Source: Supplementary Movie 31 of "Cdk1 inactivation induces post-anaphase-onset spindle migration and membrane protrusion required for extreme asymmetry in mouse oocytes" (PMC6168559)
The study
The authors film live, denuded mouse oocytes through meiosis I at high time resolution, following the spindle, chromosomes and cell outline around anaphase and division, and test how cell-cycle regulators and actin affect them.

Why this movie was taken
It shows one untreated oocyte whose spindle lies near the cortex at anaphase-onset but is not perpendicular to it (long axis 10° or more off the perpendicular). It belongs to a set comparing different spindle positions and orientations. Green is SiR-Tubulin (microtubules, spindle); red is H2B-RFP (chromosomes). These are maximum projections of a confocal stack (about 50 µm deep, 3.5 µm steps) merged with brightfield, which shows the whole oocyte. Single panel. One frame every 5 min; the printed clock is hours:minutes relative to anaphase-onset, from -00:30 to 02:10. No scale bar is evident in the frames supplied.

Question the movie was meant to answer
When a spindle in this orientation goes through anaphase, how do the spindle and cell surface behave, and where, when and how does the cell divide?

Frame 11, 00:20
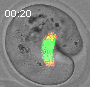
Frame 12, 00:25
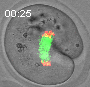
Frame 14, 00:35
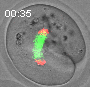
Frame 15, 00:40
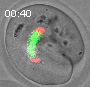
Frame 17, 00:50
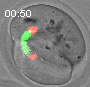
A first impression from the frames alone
Whole anaphase spindle is carried sideways across the oocyte instead of rotating. Seen: the fold reaches the spindle by 00:20. Both H2B masses and the midzone then travel away from it, fastest around 00:35-00:50, while the midzone bows ahead of the poles. The axis stays side-on. The sharp tip of the cleft lags from 00:35, but a blurred edge keeps following the midzone. Inference: the out-of-focus fold pushes the midzone, or furrow-driven cytoplasm carries it. Either would turn a cortical spindle into a more central one and convert an intended polar body extrusion into a near-equal division.

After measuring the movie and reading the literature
Ingrowing cleft and spindle cross egg together
In one mouse egg whose division spindle lay side-on to the cell surface, a cleft growing in from that side and the middle of the spindle moved together almost to the opposite side, the spindle bending like a bow instead of turning; whether the cleft pushed it was not tested.

What could not be tested comes first. The cause needs furrow ablation or myosin inhibition, and three-dimensional membrane imaging; none exists here. The lag test between fold and midzone was uninformative (r=0.25), and an automatic furrow-depth test in two other movies failed. Everything below about whole-spindle travel rests on 1 of 1 oocyte.

The spindle does move sideways. From 00:15 to 00:55 the midzone travels about 30 px along a 69-px line from the first furrow to the opposite cortex, and the midpoint of the chromosome masses about 23 px; a pixel is about a micrometre if the oocyte is of usual size. The pole axis stays within 17 degrees of vertical from 00:10 to 01:35, so this is not the rotation that makes a polar body. The midzone leads, its bow growing from 2 to 10 px, while background and cell outline stay nearly still.

In the blue channel the cleft is a dark/bright fold, a contrast absent at the spindle before furrowing. It closes to about a pixel from the spindle's trailing edge at 00:10-00:20. The spindle is nearly stationary from 00:05 to 00:15 (0.6 px per frame), then moves 2-7 px per frame with the fold at or overlapping it. This favours a furrow pushing the midzone. Migration in Movies 30 and 33 is pole-first, a different geometry.

Several measurements go against a simple push. About 8 px of displacement relative to the cell centre occurs at 00:00-00:05, before contact. Movie 32 bows 5 px although its furrows are close to equal, and Movie 33 bows more, about 12 px, while extruding a polar body. Only Movie 26 bows away from a furrow that looks deeper, by eye, and it later straightens. Granules ahead of the spindle are swept aside, as pushing or flow would both do.

The source paper reports the outcome in other words: the midzone stayed stationary relative to the overlying cortex and the furrow tracked through the centre. If that cortex moves inward the midzone must move with it, but this is not drawn out. Fig. 8d shows the displaced, bowed spindle without comment. The distal cortex indents at 00:45-00:50 in this movie, qualifying the statement that it does not furrow.

Inward pushing of the central spindle by the furrow is already published for meiosis II, where it drives rotation. What remains is one meiosis I oocyte showing translation instead: a new case of a known kind, with its mechanism untested.

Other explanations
1. Furrow-driven cytoplasmic flow carries the spindle (25%). For: block matching shows motion toward the far cortex around the spindle, and granules ahead turn along the far cortex at 00:30-00:45. Against: little flow at 00:05-00:15 although the furrow is ingressing. Vectors near the spindle track the fold itself, so this is not separated from pushing.

2. Self-propelled spindle (formin F-actin post-anaphase migration, the paper's mechanism) with the furrow following its midzone (15%). For: the pre-contact 8 px, and the lack of lag. Against: known migration is pole-first (Movies 30, 33); here the midzone leads, and the spindle nearly stalls until the fold arrives.

3. Cell rotation, rolling or stage drift (under 5%). Background is steady and the fitted centre moves 4 px or less in frames 8-20, against 30 px of midzone travel.

4. Projection: fold passes over or under the spindle. The motion is real either way, but 'contact' could be an illusion; not excluded from a maximum projection plus one brightfield plane.

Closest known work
Nearest, opened at keyword passages: PMC8448345, mouse meiosis II. RhoA-dependent furrow ingression pushes the central spindle inward, modelled as a prescribed inward velocity perpendicular to the spindle axis; with chromatid clusters attracted to the cortex this is unstable and rotates the spindle. Same: furrow displaces the midzone of a parallel spindle inward. Different: meiosis II, rotation and a small polar body. Left as new: one meiosis I oocyte in which the spindle translates nearly to the far cortex without rotating.

PMC7341875 (opened in part): Nampt- or Mos-depleted meiosis I oocytes furrow unilaterally on the midzone-near side, giving large polar bodies; no carried midzone in the passages read.

PMC3256179 (opened at passages): symmetric meiosis I from centrally placed chromosomes after raised cAMP; different cause.

PMC5177604 (not opened, search abstract only): local ECT2 targeting gives unilateral furrows.

PMC9016623 (not opened, search abstract only): unilateral furrows in multinucleate Dictyostelium.

The source paper's ref. 39 (cortex compression gives the same cleavage pattern) was not located or read and could already show this movement.

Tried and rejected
Drift and cell shift: too small to explain the travel (the bottom-right patch at frames 7 to 8 is contaminated by the cell edge). A 'steepest fall' front detector locked onto granules or cortex and was replaced by a half-max front. Fold-midzone step lag: r=0.25, uninformative; position r=0.98 is a shared trend and not evidence of cause. Flow mapping could not separate pushing from carrying. Automatic furrow-depth measurement in Movies 32 and 26 failed; read by eye from the same picture, Movie 26's upper notch is nearer the chord midpoint at 00:20 (about 21 against 32 px), whereas Movie 32's are about 28 and 24 px at 00:15, close to equal. My earlier claim that both movies bow away from a deeper furrow is therefore withdrawn for Movie 32. Movie 26 midzone estimates before frame 6 and Movie 30 estimates after 00:45 are unreliable. Literature searches for a furrow displacing a spindle in other eggs gave no match.

